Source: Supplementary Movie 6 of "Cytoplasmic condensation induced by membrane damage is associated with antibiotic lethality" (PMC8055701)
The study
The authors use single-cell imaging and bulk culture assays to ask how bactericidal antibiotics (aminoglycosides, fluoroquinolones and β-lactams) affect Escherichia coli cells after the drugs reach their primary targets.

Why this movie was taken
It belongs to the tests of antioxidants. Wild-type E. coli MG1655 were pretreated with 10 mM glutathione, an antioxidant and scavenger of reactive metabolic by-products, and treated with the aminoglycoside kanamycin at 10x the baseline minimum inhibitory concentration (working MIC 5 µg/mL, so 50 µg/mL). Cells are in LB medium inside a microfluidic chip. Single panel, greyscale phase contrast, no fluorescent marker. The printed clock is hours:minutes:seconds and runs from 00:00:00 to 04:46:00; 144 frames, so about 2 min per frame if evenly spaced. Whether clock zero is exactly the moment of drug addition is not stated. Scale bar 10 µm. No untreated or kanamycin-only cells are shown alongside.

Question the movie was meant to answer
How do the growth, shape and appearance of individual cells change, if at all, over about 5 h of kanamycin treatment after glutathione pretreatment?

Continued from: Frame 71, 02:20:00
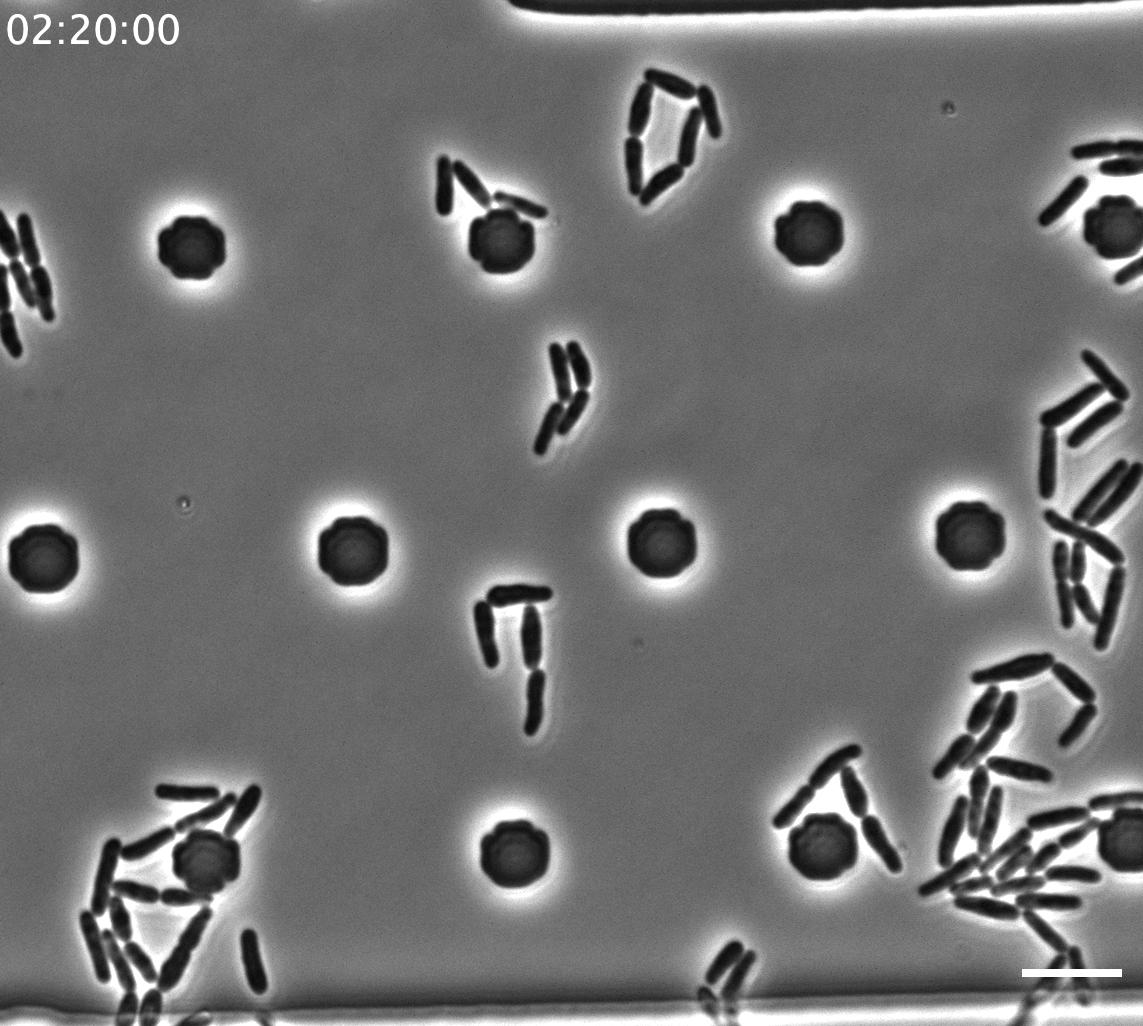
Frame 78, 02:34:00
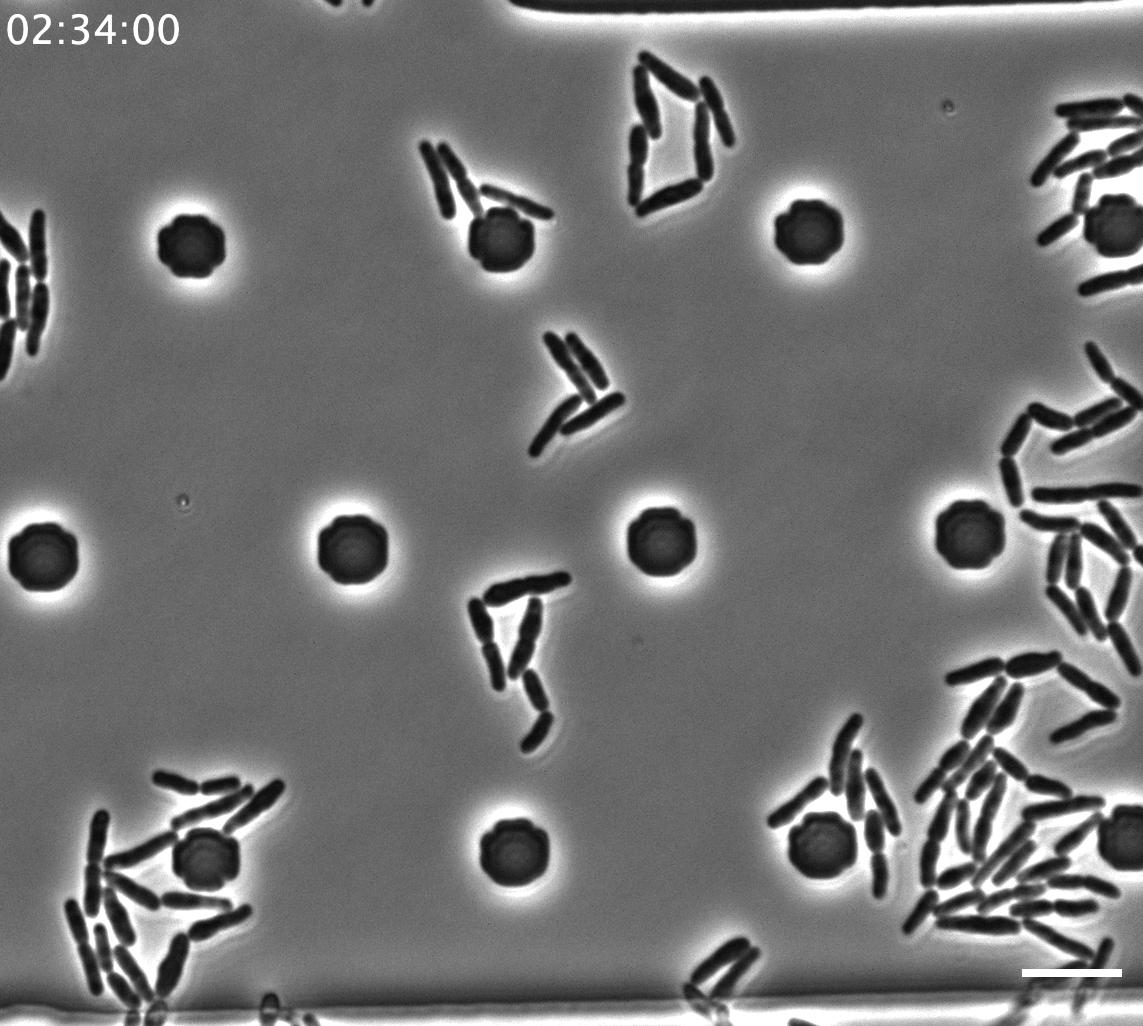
The cells continue in exponential growth, making wall and cytoplasm together, so protein synthesis is still supporting proliferation about two and a half hours into the record. The mid-chamber groups and the ring near the top edge each gain about 30 to 36% in total length in 14 minutes, a doubling time near 32 to 35 minutes, indistinguishable from before.

Their cycles are partly in step by descent. The six ring cells, born near the last frame, only elongate from about 5.5 to 7.5 µm, while two of the four lower mid-chamber cells divide and their relatives keep lengthening to about 8 to 9 µm. Timing differences like this are ordinary. A rod of about 10.5 µm at the right is probably predivisional rather than filamentous.

Some rods are broadest at mid-length; pole tapering remains the simplest explanation, though early envelope stress is possible. None turns pale or lyses. The slow isolated rod leaves by 02:24, so its fate is unknown, and one cell at the lower-right post was probably carried in rather than born there.

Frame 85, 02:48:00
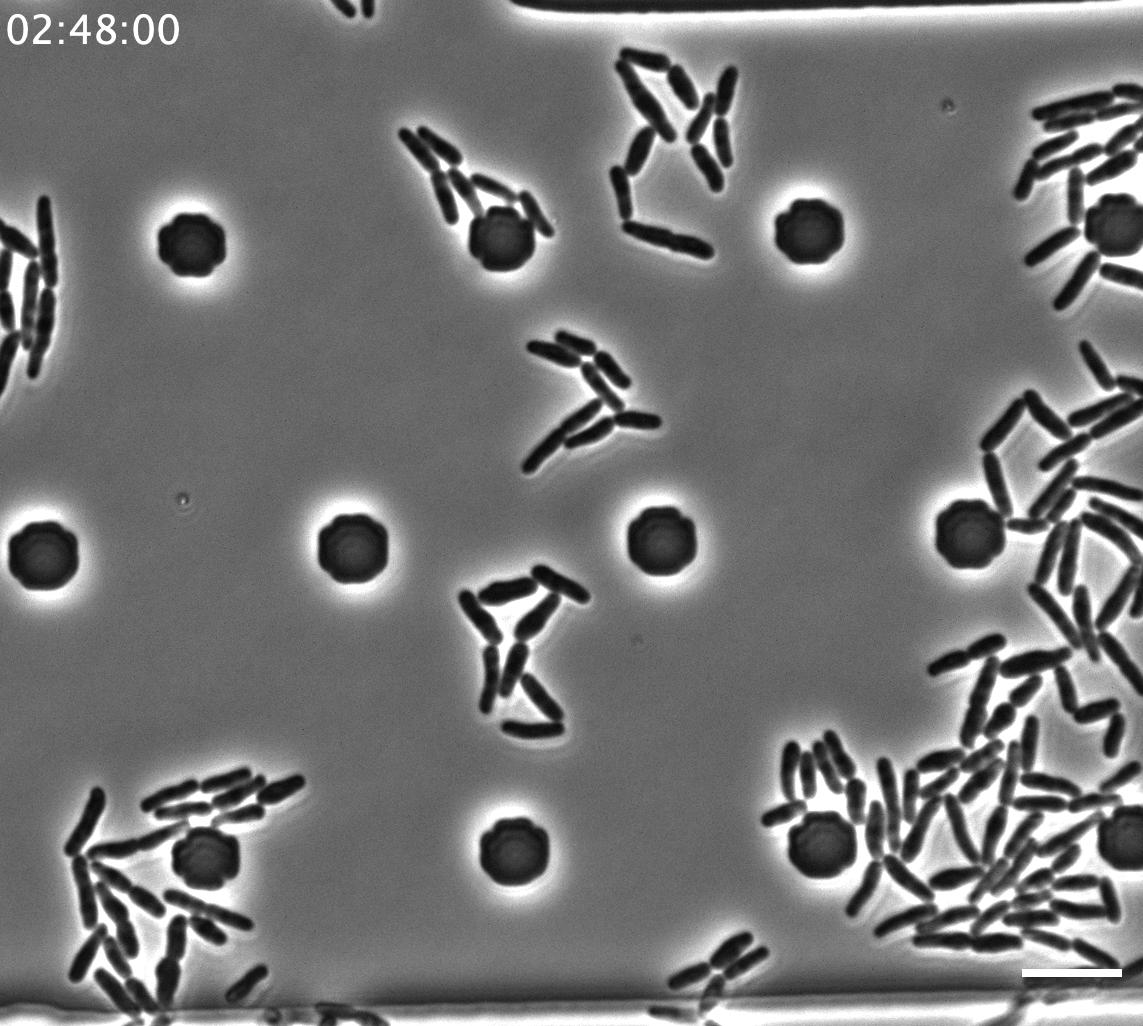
The cells keep converting nutrients into new wall and cytoplasm at nearly the same pace, and most of the cohort born around 02:20 now completes septation. The two mid-chamber groups and the upper-post group gain about 36 to 40% in total length in 14 minutes, a doubling time near 30 minutes; the top ring gains about 30%, slightly less but within measurement error. All three upper-post cells divide, and four of the six ring cells do, while their two undivided relatives reach about 9 µm. That spread still fits ordinary cycle variation rather than a division block.

The 10.5 µm rod at the right splits by 02:40, supporting the earlier predivisional reading. At the lower-right post, elongating sisters hinge and fold alongside one another, and this colony now touches its expanding neighbour.

Some cells remain broad at mid-length, but their neighbours keep dividing and none pales or lyses. Kanamycin is therefore still not visibly limiting protein synthesis; whether glutathione is responsible remains open.

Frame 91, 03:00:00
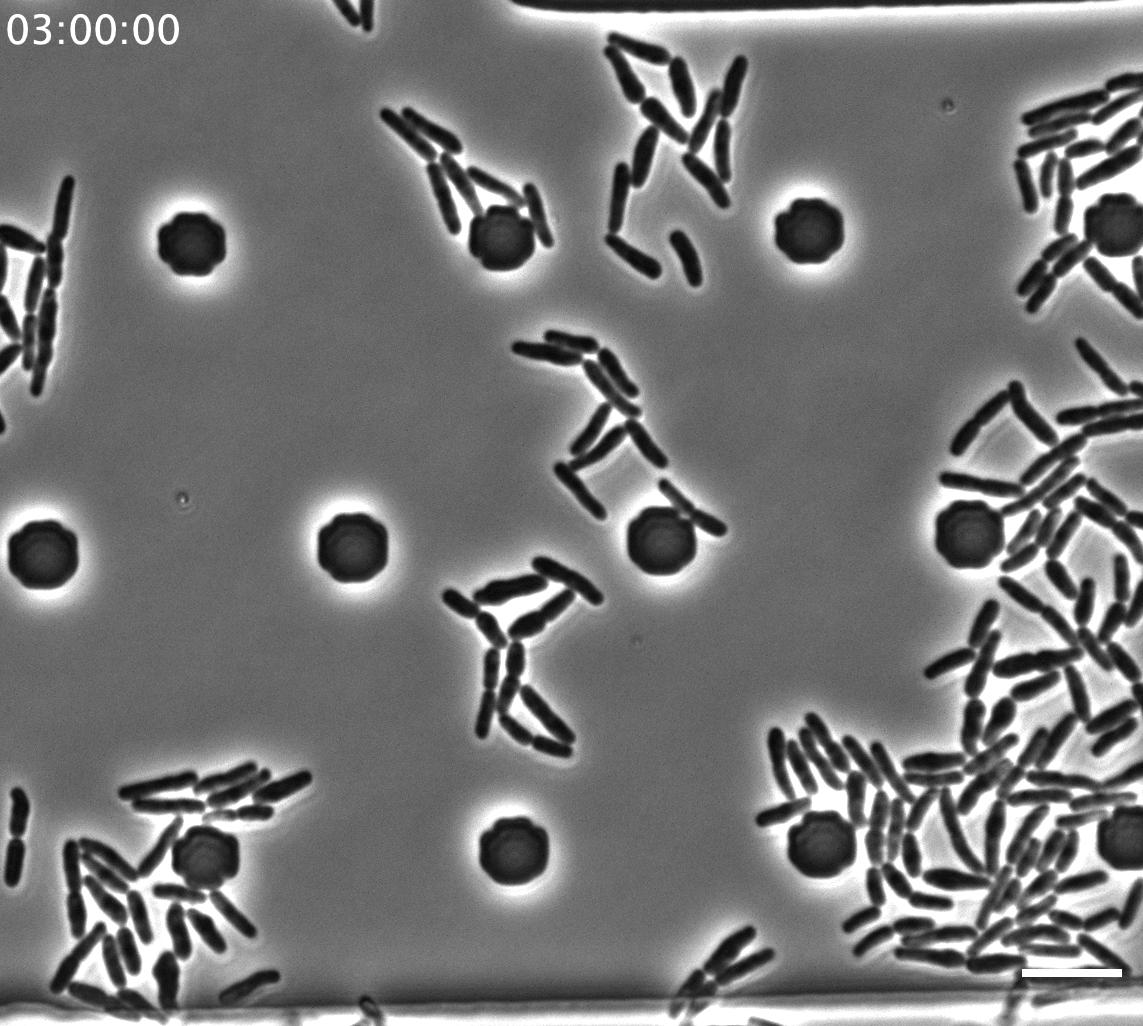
Growth remains exponential at three hours, so protein synthesis still supplies wall and cytoplasm at the earlier rate. Both mid-chamber groups, the upper-post group and the top ring gain about 25 to 32% in total length in 12 minutes, a doubling time near 30 to 37 minutes.

The two long ring cells left undivided at 02:48 both split, taking the ring from ten cells to twelve and confirming a timing difference rather than a division block. Four of the eight lower mid-chamber cells also divide, whereas the six upper-post cells, born about 12 minutes ago, only elongate.

The broad, tapered rods in the right-hand colony are not arrested: two I can follow lengthen by roughly 20 and 30%, and one deepens its waist. That weakens the idea of envelope injury, though mild wall stress remains possible.

The faint rod seen briefly beside the lower-left colony is probably a cell moving during exposure, not lysis; a similar dark rod then settles nearby and pinches. Low effective kanamycin exposure or protection both remain possible.

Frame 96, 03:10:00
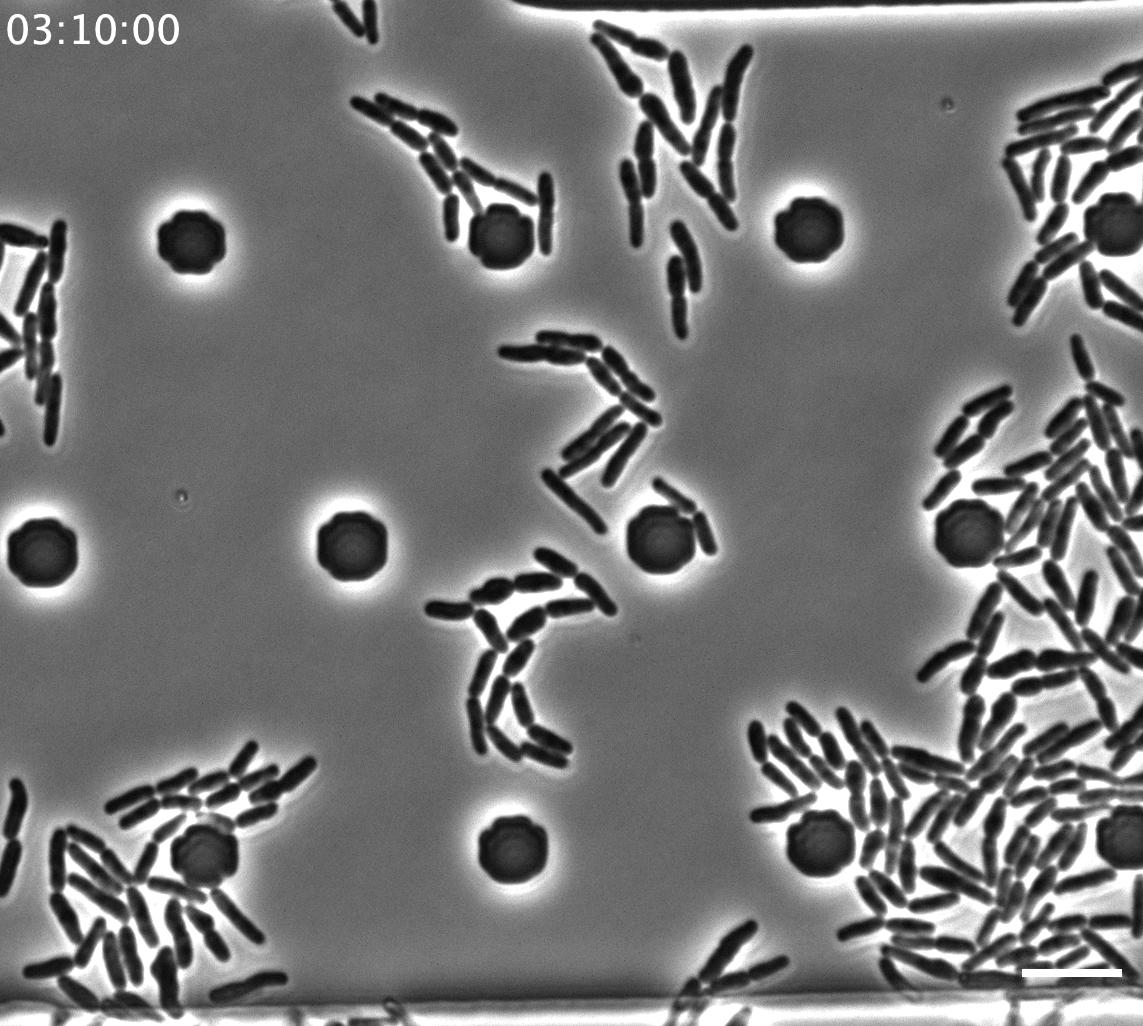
The cells are still turning over full cycles of growth and septation, so translation remains adequate past three hours. The top ring and the lower mid-chamber group each gain about 20% in 10 minutes, a doubling time near 40 minutes, while the upper-post group gains nearly 30%; the slower groups may be easing off slightly, but crowding also blurs the measurement. Five of the six upper-post cells, born around 02:48, have already divided or constricted deeply, about 20 minutes later. The last undivided long rods of the lower mid-chamber group also split, taking its eight earlier cells to about sixteen.

One of those divisions leaves a misshapen daughter. By 03:06 the broad rod at the top of the lower mid-chamber group separates into a normal rod and a shorter, bulging cell about 2 µm wide, when most cells are nearer 1.2 to 1.4 µm. Dividing shows it is not arrested, but its wall is no longer being laid out at even width, so mild envelope stress is possible in this cell. One of the broad, tapered rods in the right-hand colony also separates into two dark daughters. Kanamycin is not visibly limiting growth overall, and the reason remains unresolved.

Between 03:04 and 03:06 the left-edge group, the ring's lowest cell and the upper part of the right-hand colony all shift together. That is probably a flow disturbance rather than a cell response, since growth continues on either side of it.

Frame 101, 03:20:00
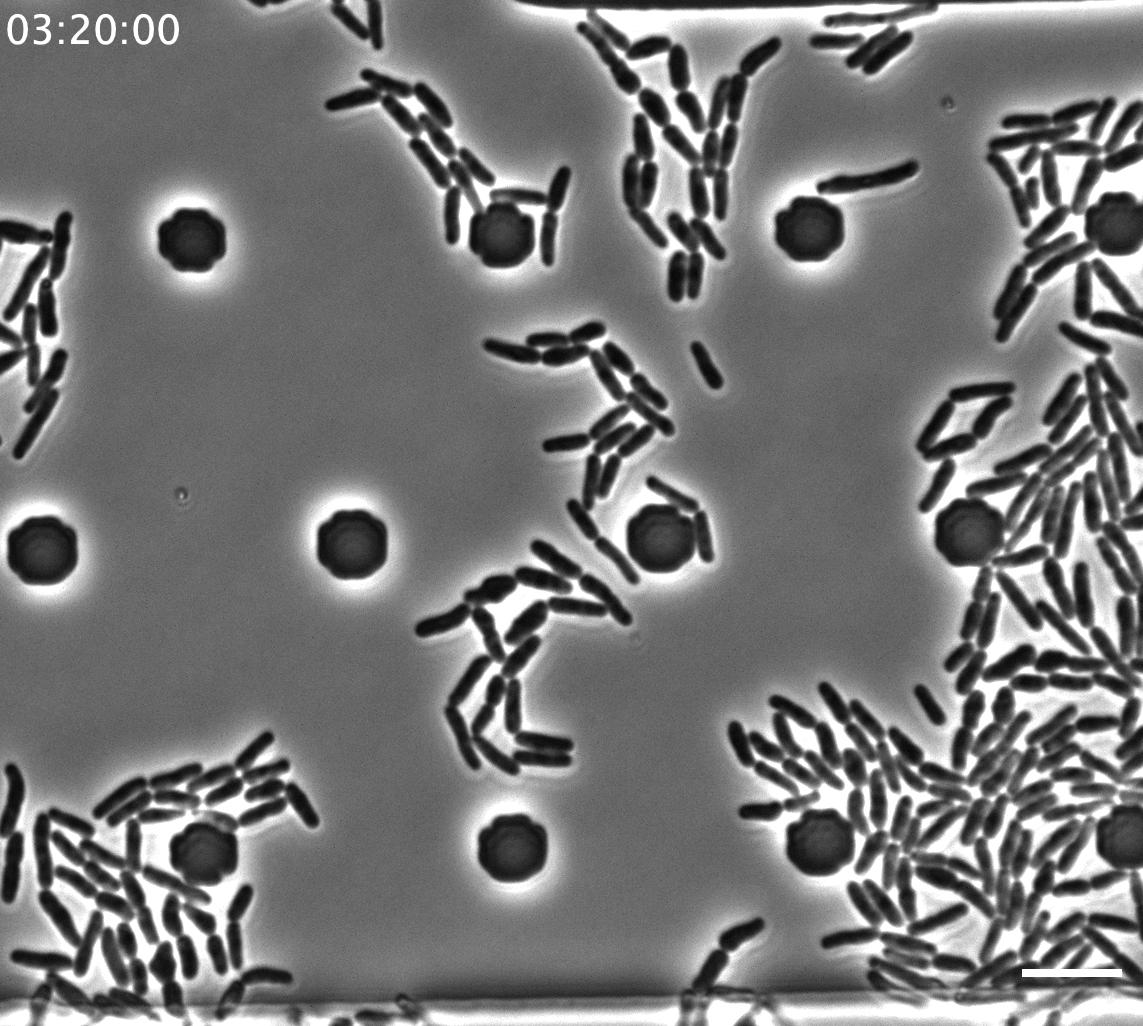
The cells begin another round of septation on schedule, so translation is still supplying both growth and division at 3 h 20 min. In the top ring, most of the waisted rods have become pairs, raising the group from about twelve cells to more than twenty, roughly half an hour after its previous round. The long rod at the foot of the upper mid-chamber group grows from about 8.7 to 10.7 µm while splitting, a doubling time near 33 minutes. The lower mid-chamber cells, born more recently, mostly just elongate.

Separation also releases cells: the lowest ring cell comes free by 03:16 as a lone 5 µm rod, and a bent rod at the edge of the right-hand colony shortens by then just as a loose dark rod appears beside it, probably its freed daughter. The 10 µm rod by the upper-right post and the small cluster at the top wall arrive suddenly at 03:20, so flow brought them; the rod is not evidence of filamentation.

In the left-edge group a round body under 1 µm across, with a brighter centre, now sits at one cell's pole. It could be a minicell pinched off at the pole, a protein inclusion or debris.

Cells inside the crowded colony look greyer than those at its edge, but overlapping phase halos can cause this, and I see no lysis.

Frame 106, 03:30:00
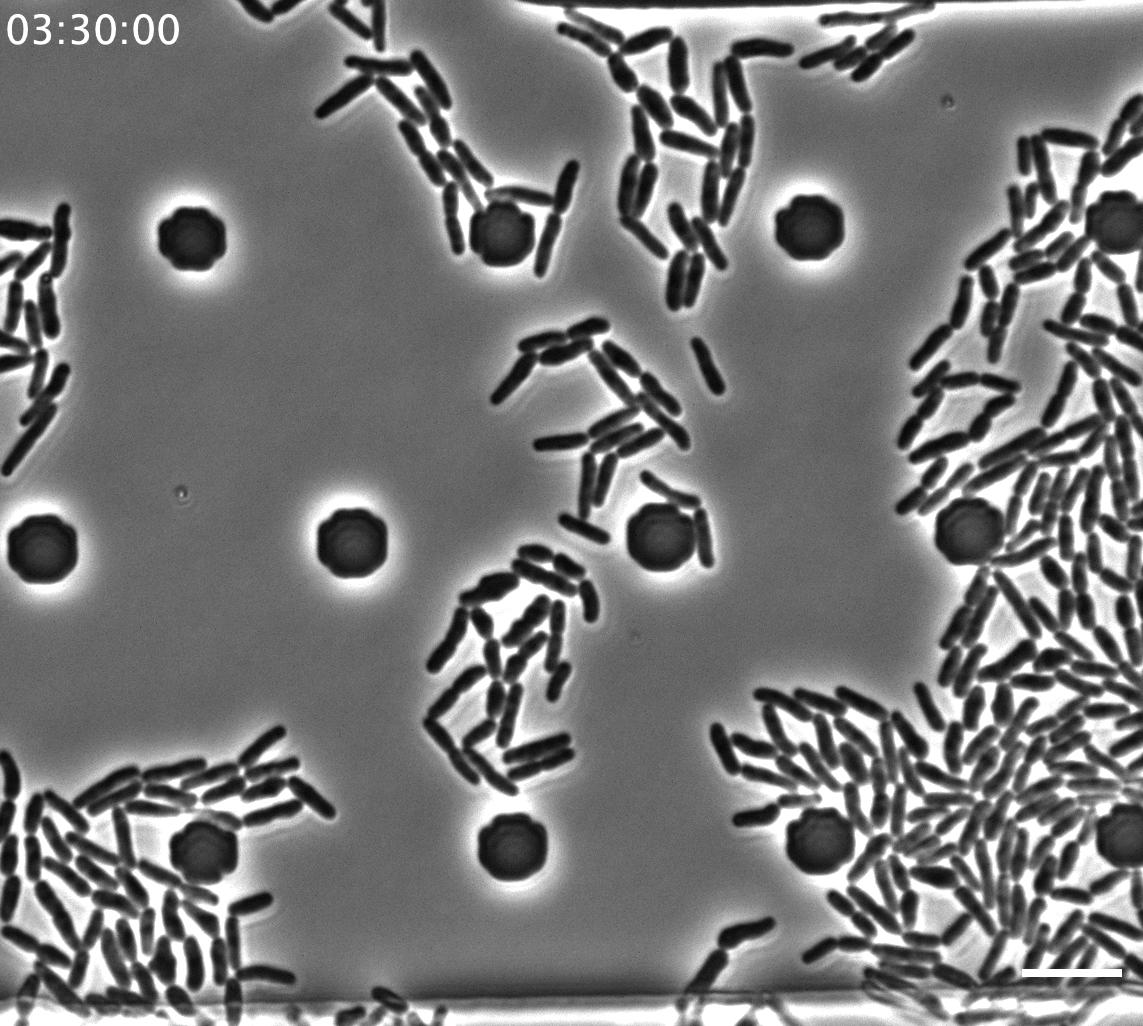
Three and a half hours in, protein and wall synthesis still sustain steady growth, a little slower than in the second hour. The isolated rod between the top ring and the mid-chamber post lengthens from about 5.3 to 6.3 µm, a doubling time near 39 minutes against roughly 30 to 35 earlier. It touches no neighbours, so neither merging, overlap nor local crowding can explain its rate.

Septation also continues beside the right-hand middle-row post. Cells forming the open diamond become waisted or separate, and the rod below it bends at its division site before its daughters fold side by side by 03:28. The lower mid-chamber chain abruptly folds inward around then, probably as joined poles hinge under growth or flow.

The bulging cell in that chain stays dark and lengthens by about 15%, from 5.3 to 6.1 µm, while remaining about 2 µm wide. Its growth is close to its neighbours', so the defect is in wall shape rather than biomass production. The long rod at the upper-right post leaves by 03:22, and loose cells join the right-hand colony, so counts there mix transport with birth.

